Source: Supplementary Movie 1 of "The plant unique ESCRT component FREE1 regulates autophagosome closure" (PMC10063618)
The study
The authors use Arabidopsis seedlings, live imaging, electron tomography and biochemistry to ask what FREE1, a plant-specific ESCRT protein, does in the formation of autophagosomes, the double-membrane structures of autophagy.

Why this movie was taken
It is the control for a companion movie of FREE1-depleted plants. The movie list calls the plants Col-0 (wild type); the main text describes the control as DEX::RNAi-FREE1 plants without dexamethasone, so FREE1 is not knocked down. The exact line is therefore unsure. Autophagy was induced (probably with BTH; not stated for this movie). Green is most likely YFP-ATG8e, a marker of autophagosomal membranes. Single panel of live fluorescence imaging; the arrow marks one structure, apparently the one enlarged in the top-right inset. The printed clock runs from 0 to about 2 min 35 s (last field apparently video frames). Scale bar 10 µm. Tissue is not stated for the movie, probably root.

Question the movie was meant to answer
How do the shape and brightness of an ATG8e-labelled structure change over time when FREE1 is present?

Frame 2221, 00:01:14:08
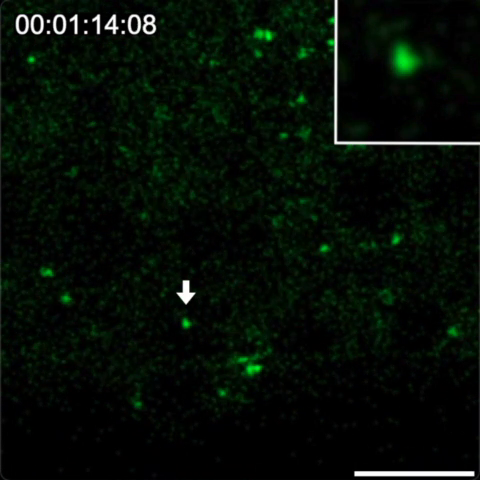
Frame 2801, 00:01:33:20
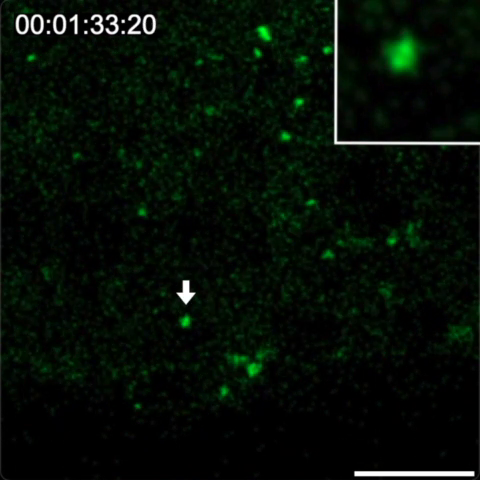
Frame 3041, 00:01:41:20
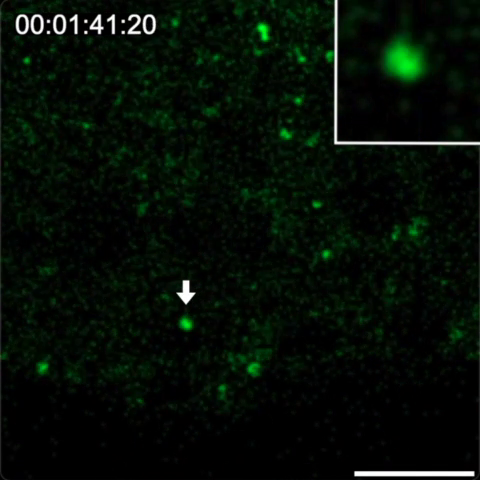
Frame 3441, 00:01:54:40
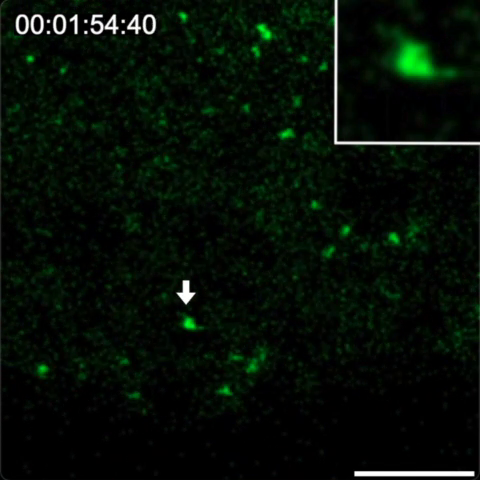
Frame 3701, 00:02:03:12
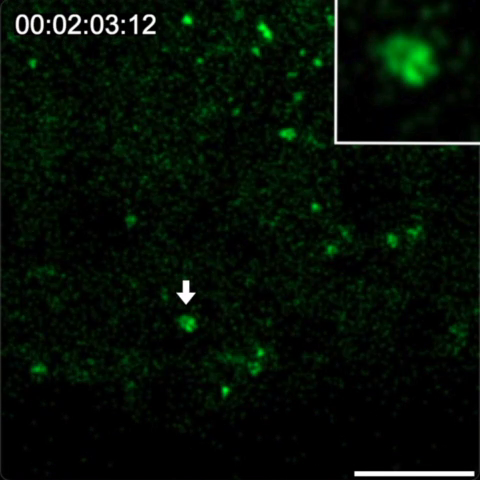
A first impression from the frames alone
Growth looks one-sided: the dim edge stays near the starting site while the base advances away from it. Seen: in the inset, the body's arrow-facing edge stays at nearly the same place from about 74 s to the final ring, while the opposite, brighter edge moves outward. The centre therefore shifts by a few tenths of a µm as the body widens. The notes treat the site as simply fixed. Inference: the phagophore may be anchored at its mouth or rim (for example an ER contact supplying lipid), with the cup pushed outward from there. The anchored edge is also the persistently dim one where projections recur. Caveats: part of the shift happened before measurable widening, and a small body below it also drifts the same way, so local cytoplasmic drift could contribute.

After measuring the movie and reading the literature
Two forming autophagosomes widen mostly to one side
As the marked plant autophagosome widens, one edge stays nearly still while the opposite edge moves about 0.6 µm, and one of two other enlarging bodies does much the same; but the marked body was already drifting that way, so anchoring is not shown.

An autophagosome starts as a small membrane seed that widens into a cup and closes. If one flank were held, by an endoplasmic-reticulum contact for example, it should grow away from that side. The first reader saw this in the arrowed structure and proposed its dim, arrow-facing mouth as the attachment.

The evidence against that attachment comes first. Before widening, the spot was already travelling the same way: its upper edge moved 0.36 µm in the first 74 s, and its downward speed hardly changed when widening began (0.071, then 0.054 px/s). A body drifting down while its radius grows at 0.055 px/s shows a nearly still upper edge by cancellation. In a second enlarging body, A, brightness is unrelated to growth direction. No marker for the reticulum, ATG2 or ATG9 is present, and local drift correction proved too unstable.

The geometry itself is real. From about 74 s to the last distinct image the lower edge moved 7.4 px (0.62 µm) and the arrow-facing edge 0.2-1.4 px, depending on threshold; a blurred-disc fit agrees. The right edge advanced far more than the left, so the quiet part is the upper-left corner. Whole-field drift was about 1 px or less. The last seconds are a frozen picture.

Does it recur? Fourteen late bodies could be tracked back to about 60 s. Three enlarged clearly, and 2 of 3, the arrowed body and A, kept one flank within 1-2 px; the third moved 8.2 px with no fixed flank. Body A is the better case: nearly stationary before 74 s, it shifted up and right as it enlarged. The arrowed body's rightward shift also began with growth. Their directions differ, so shared drift cannot explain both. Yet 3 of 11 non-enlarging bodies moved by the 2.5-5.5 px needed for cancellation, so two matches are weak evidence.

The FREE1-depleted movie cannot test the point, because its arrowed arc does not widen and slides sideways. In the passages read, the source paper uses the movies only for closure; Supplementary Fig. 3 was not available.

Yeast work already describes phagophores with the rim on the reticulum and the back on the vacuole, and a tether holding them there. What is left is two edge tracks in a plant cell. I commit to real one-sidedness with anchoring unproven, at 0.28 for a fixed flank and 0.08 for a dim mouth. Tracking many enlarging bodies against an ER marker would settle it.

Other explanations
1. Anchoring at the dim mouth/rim (reader's inference). For: the arrowed body's still corner is dimmer. Against: in body A brightness has no relation to growth direction (projection 0 to -0.04 px, against +0.14 to +0.40 in the arrowed body), one of the reader's own refuting conditions; no marker; about 0.5 µm resolution. 0.08.
2. Fixed flank, mouth position unknown. For: 2 of 3 enlarging bodies; body A's shift starts with growth. Against: third body moves 8.2 px; arrowed body moved 0.36 µm first; A's trailing edge advances 1-2 px, so it is not strictly fixed. 0.28 overall, 2 bodies only.
3. Movement that cancels radius growth. For: unchanged downward speed; 3 of 11 non-enlarging bodies move enough. Against: rightward shift and body A's shift start with growth. 0.57 for the arrowed body.
4. Stage or whole-tissue drift: at most about 1 px, and the bodies diverge. Rejected; local flow remains possible, and a faint neighbour moved +2.2,+2.2 px.
5. Brightness/threshold artefact: excluded in the growth phase, where half-maximum, fixed threshold and disc fit agree; it does affect the fixed-threshold upper edge before 74 s.
6. Tilted cup or out-of-plane movement: untestable in one optical plane.

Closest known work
Nearest: PMC10148235 (opened; yeast) states that expanding phagophores have a defined orientation, rim contacting the ER and convex back on the vacuole, with Atg2/Vps13 at the rim. Same: growth relative to a fixed contact is expected. Differs: yeast, known contacts; no opposing-edge track seen in the passages read.
PMC6899017 (opened; yeast): Vac8 holds the assembly site and forming autophagosome at the vacuole throughout formation. Same: one attached flank. Differs: yeast, tether identified.
PMC7193052 (opened; plant review): predicts VAP27 as anchors at ER-autophagic contacts; no edge tracking in passages read.
PMC9954227, PMC7579975 (opened): reviews on ER cradle, omegasome, Atg2 tethering.
PMC6511744 (abstract only): Atg2 at the isolation-membrane edge near ER exit sites.
Recalled but not found by search: Le Bars and colleagues, ATG5 and cortical ER in Arabidopsis; a lead only.
Left as new: only opposing-edge tracks of two ATG8e bodies in a living plant cell, without a cause.

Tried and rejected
First measurement box lay below the body and is discarded; the kymograph corrected it. First Movie 2 track locked on the arrow; redone with the arrow masked. Body A's early track in a check included a neighbour; redone with it masked. Local drift registration was too unstable for correction. The disc fit hit its gradient bound before about frame 2400, so its pre-growth values are not relied on. The null of 1 in 11 bodies was too favourable; a backward track of all late bodies gives 3 in 11 and one enlarging counter-example.

